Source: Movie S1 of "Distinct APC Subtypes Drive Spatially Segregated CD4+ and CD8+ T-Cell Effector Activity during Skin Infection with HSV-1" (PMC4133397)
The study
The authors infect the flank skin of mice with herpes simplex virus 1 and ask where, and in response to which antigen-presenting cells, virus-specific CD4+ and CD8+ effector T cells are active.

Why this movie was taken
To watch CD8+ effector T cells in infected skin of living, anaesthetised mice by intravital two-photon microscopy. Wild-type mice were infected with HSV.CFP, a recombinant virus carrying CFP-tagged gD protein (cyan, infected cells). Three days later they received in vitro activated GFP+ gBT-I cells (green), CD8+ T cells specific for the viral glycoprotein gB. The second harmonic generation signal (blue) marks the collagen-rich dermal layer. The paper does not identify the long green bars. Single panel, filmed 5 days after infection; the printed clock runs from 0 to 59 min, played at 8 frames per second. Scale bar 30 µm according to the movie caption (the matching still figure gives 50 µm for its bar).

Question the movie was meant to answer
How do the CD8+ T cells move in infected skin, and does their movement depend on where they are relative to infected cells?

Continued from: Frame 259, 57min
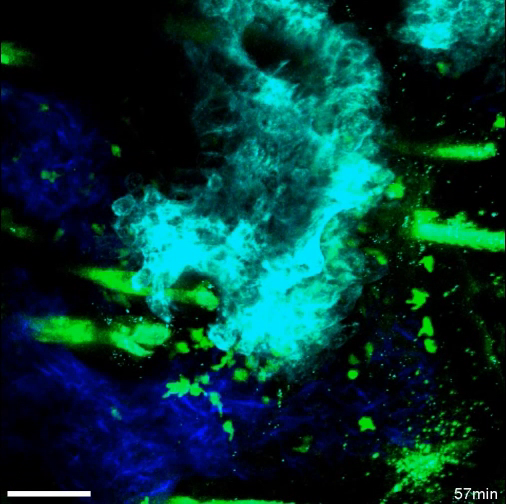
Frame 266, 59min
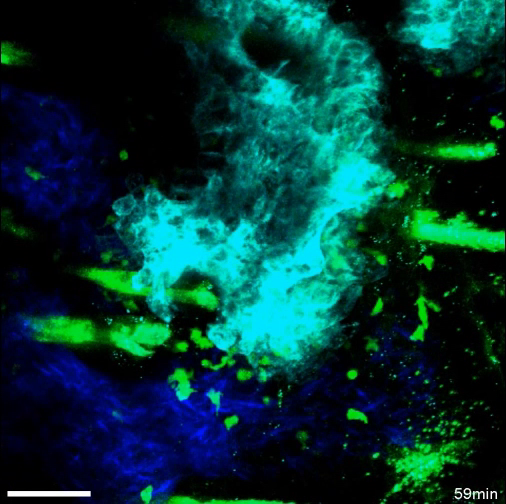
The gBT-I cells end the hour as they spent most of it: crawling through dermis and lingering, while still reshaping, beside infected cells. Below the lesion, one dermal cell stretches and crawls about 4–7 µm up and left with a narrowed rear, and another draws in its tail as it advances 3–5 µm. Left of it, one moves 5–9 µm away and another 3–5 µm inward, so direction remains mixed. The round cell near the lower tip and the one against a gD-marked body at the upper right edge stay parked, and the loose lower-left chain draws into a lobed clump.

On the right flank, the spiky body and the cells below it link into a thin, branched chain, probably by touching or overlapping, while another cell sharpens nearer the infected edge.

Over the hour, tracked cells beside the lesion made about a third of the four-minute net displacement of those well away from it, and roughly twice as many gBT-I cells are now visible, most of the gain close to infection. Proximity therefore biases cells toward slow, local, reversible movement without dictating it. Antigen recognition is plausible but not separated from chemokine or adhesion, and the gD-marked sheet shows no clear loss, so killing is not demonstrated.

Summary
HSV-1 has formed a dense, probably epithelial sheet of gD-marked infected cells, and virus-specific effector gBT-I cells search the surrounding skin by amoeboid crawling. From 0 to 10 min, dermal cells crawl at up to about 4–8 µm/min, while many against the lower border reshape within a cell length. By 16 min, two dermal cells have slowed at that border. Between 28 and 40 min, cells arrive, overlap, separate and sometimes leave, so retention is reversible. From 43 to 59 min, more cells reach the border, a round cell stays parked just outside the lower tip, another presses against a gD-marked body at the upper right edge, and right-flank groups form and dissolve. Over the hour, the visible gBT-I cells roughly double, from about 17 to about 34. Those on or within about 7–12 µm of gD rise from about 5 to 16, probably through arrival and retention, though depth shifts may contribute. The infected sheet shows no clear loss; its signal rises, mostly in the first 12 min, more likely from tissue settling in depth than from spread. Killing is not demonstrated.

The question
Yes, movement depends on position, although not absolutely. The cells crawl with changing shape and mixed direction. Tracked cells on or within about 7–12 µm of the gD-marked tissue shift a median 2.5–4 µm net in four minutes, against 8–13 µm for cells more than about 15–24 µm away (27 and 34 tracks; each range spans the two scale-bar values, and T-cell size fits the larger better). The contrast holds in each third of the hour. Far from the lesion, cells step inward more often than outward (about 47% against 25% of three-minute steps), a modest inward bias. Counter-evidence remains. One dermal cell about 20–35 µm from the border hardly moves for some 45 min, a fast cell runs beneath the lower tip at 43–47 min, and cells leave the border at 28, 40 and 50–54 min. The movie does not give the cause. Antigen recognition would explain the slowing, but effector CD8+ T cells also enter epidermis in response to CXCR3 signals, and skin-resident memory T cells move more slowly in epidermis than T cells do in dermis (PMC4099935), so chemokine, adhesion and tissue packing remain alternatives. One field without an antigen control cannot separate them.

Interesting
1. Two arrests look different. At the upper right edge, T-cell bodies close on a rounded gD-marked body at 40–47 min, form a crescent against it and remain to 59 min, while the gD-marked body persists. Near the lower tip, a round cell holds its place to within about 2 µm from 43 to 59 min, some 14–23 µm from visible gD. The first may be antigen engagement, the second antigen on an unlabelled presenting cell or infection at another depth. The arrests are fairly certain, their causes are not. In other in vivo imaging, killer-cell contacts with infected cells average about 12 min, and infected cells are likelier to die after repeated contacts (PMC7793284). Test with a calcium reporter, a death reporter, labelled myeloid cells and MHC-I blockade.

2. T-cell-like signal in a rounded pocket in the sheet's right side builds through the hour, most steeply from 34 to 45 min, and then persists. This could be entry at a permissive site, such as a follicle. Confidence is low to moderate, since a smaller rise elsewhere in the sheet points to some depth or background change. Test with z-resolved tracking and basement-membrane labelling.

3. The bright specks at lower right are probably not infected cells. Their CFP-channel signal falls to about half by 12 min and under a third by 59 min while their GFP-channel signal stays; the sheet's CFP does not fall, and the hairs' falls partly. Bleaching autofluorescent debris or phagocyte contents would fit. Confidence is moderate. Test with spectral imaging, uninfected skin and phagocyte reporters.

